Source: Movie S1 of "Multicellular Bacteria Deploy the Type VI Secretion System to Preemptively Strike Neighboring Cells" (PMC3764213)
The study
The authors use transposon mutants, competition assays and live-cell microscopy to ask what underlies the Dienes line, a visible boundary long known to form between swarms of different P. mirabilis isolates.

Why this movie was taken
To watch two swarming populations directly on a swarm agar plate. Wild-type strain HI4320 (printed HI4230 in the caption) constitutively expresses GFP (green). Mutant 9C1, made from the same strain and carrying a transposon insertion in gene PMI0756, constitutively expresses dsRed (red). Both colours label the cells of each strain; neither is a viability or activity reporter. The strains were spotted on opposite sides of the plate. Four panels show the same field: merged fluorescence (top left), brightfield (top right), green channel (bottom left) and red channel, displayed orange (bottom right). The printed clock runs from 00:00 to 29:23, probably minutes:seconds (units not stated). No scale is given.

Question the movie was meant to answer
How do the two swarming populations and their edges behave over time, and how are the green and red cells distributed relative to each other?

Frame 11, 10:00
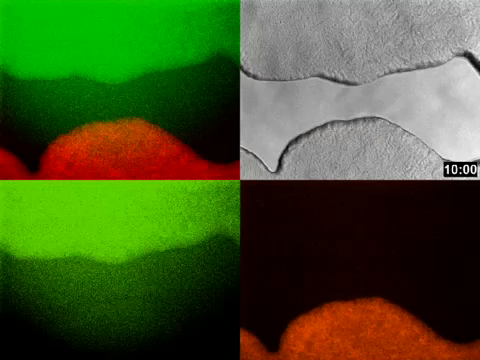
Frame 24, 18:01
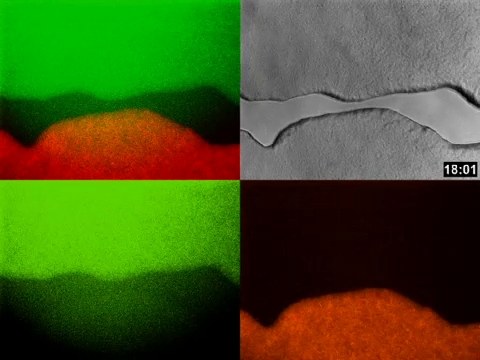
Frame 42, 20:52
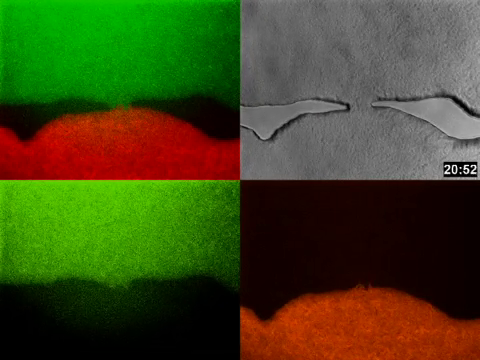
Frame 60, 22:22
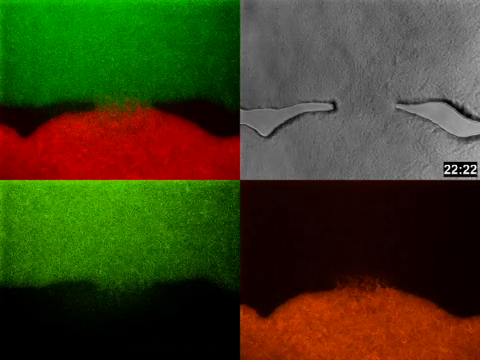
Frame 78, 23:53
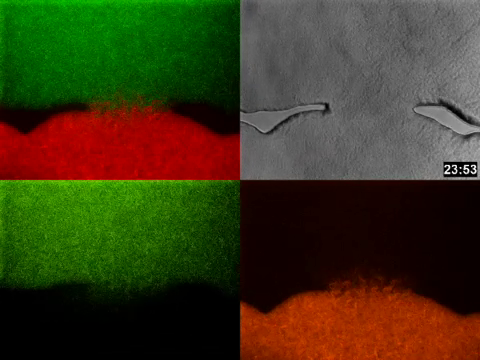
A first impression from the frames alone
Cells cross only where the meniscus is lost: the smooth 9C1 rim turns ragged within seconds of fusion. Frames: dsRed wisps appear in the bridge almost at once and spread with it, while free 9C1 rim right beside it stays smooth. The same switch recurs where the later gaps seal. Inference: the capillary edge may be what holds swarmers in a smooth front, so that removing it releases motion already present. Fusion would then act as a physical gate for cell-cell contact and for any contact-dependent attack. Chemical activation by the other strain could also do this, but it would have to be confined sharply to the fused segment.

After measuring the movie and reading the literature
Swarm cells mix only where liquid edges join
When two bacterial swarms meet, cells start crossing within seconds where the two wet edges have joined while the unjoined edge beside it stays smooth, and a pair of identical strains shows the same contrast, so the wet edge is probably what holds the cells in.

Tests still missing: 9C1 fused with itself, a cell-free film and immotile cells. What follows is one main fusion event in Movie S1, with two supporting movies and one control.

A Proteus swarm moves inside a thin sheet of liquid whose edge shows in brightfield as a dark line. The first reader saw the red 9C1 edge stay smooth until it fuses with the green wild type, then fray within seconds, only where fused. The pixels bear this out. The gap is open at frame 37 and bridged at 38, and the first red spike is in that frame. Scored independently of the red channel, the fused rim had a roughness of 0.53 px, the free rim 0.05 px and roughly the same columns earlier 0.04 px. The contrast held in 21 of 22 frames and in 140 of 140 columns before and after sealing. Green strands cross the other way. The right-hand seal repeats it in 27 of 27 columns; the left pocket does not, in 3 of 8.

Movie S4, wild type against 9C1, gives the same contrast in 71 of 74 frames for red and 74 of 74 for green. S3, two identical swarms, gives it in 28 of 28. So, for HI4320, fraying needs no foreign strain. Two results limit this: in S4 red frays slowly after sealing, and S3 is already fused when filming starts, so it speaks to place and not timing.

Movie S2 supplies a test of the cause. Its 9C1 edge faces an open gap, yet the texture just behind it changes as fast as deeper in (0.61 and 0.61 at one frame, 0.33 and 0.33 at two), and the red front stays inside the meniscus in 25 of 25 frames. Motion is therefore present behind an intact edge. The simple reading is that cells cannot leave the liquid until two edges coalesce. Capillary inflow may help at first, since the bridge opens in a jump. Causation by the capillary edge is still inference, and gating of type VI attack is untested. S2 also shows wild-type cells inside 9C1 beside an unfused gap, so the gate applies to first contact, not to later spread.

The paper already says the strains interdigitate immediately upon merging, and Figs 2 and S1 mark merge points beside gaps. Surface tension as a swarm barrier, breached locally, is published for B. subtilis. What remains is a clean, modest extension to two merging swarms.

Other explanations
1. Activation by the other strain, chemical or by contact (about 4%). For: onset coincides with contact; 9C1 self-fusion is not filmed. Against: identical HI4320 shows the same contrast in 28 of 28 frames; cells already move behind an intact edge; adjacent free rim stays smooth.
2. Passive mixing by capillary inflow, as main cause (about 10%; some early part likely). For: the bridge opens by 10 then 16 columns in its first two frames, then ~2 per frame. Against: reach grows for ~100 s and both colours interleave as strands. Immotile cells or beads would decide.
3. Optical or display effect (about 1%). For: a meniscus refracts light, and the imaged meniscus and fluorescence edge are offset in S2. Against: strands reach up to 14 px past the old rim; red level is steady.

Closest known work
Nearest: PMC4616241 (opened, passages): water surface tension restricts B. subtilis colonies; breaching that barrier at one place lets a stream of bacteria out. Left as new: breach by coalescence with a second swarm, in P. mirabilis, followed column by column with free rim as internal control.
PMC3764213, source (opened, passages): immediate interdigitation on merging, without confinement to fused segment or liquid-edge cause.
PMC6491038 (opened, passages): thin-film theory with swarm front as capillary ridge; no two-swarm fusion in passages read.
PMC11623706 (opened, passages): isolated B. subtilis swarmers stall where liquid is depleted; no fusion.
PMC8857193 (opened, passages): B. subtilis kin swarms merge, non-kin form boundaries; no contact-time rim dynamics seen.
PMC6299137 (abstract only): motile cells erode an interface with passive cells within one Serratia swarm.

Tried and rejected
Per-column onset lag as a clock: too noisy, replaced by alignment to sealing. Left pocket as a repeat: fails, 3 of 8 columns. S3 as a timing control: already fused at the start, red shows no step. S1/S4 texture correlation as proof of equal motion: amplitude confound; replaced by near-rim versus deep decay in S2. S1 green: fades too much. First S3/S4 script failed, rerun in a check. Searches for a paper timing cell mixing against film fusion found none.

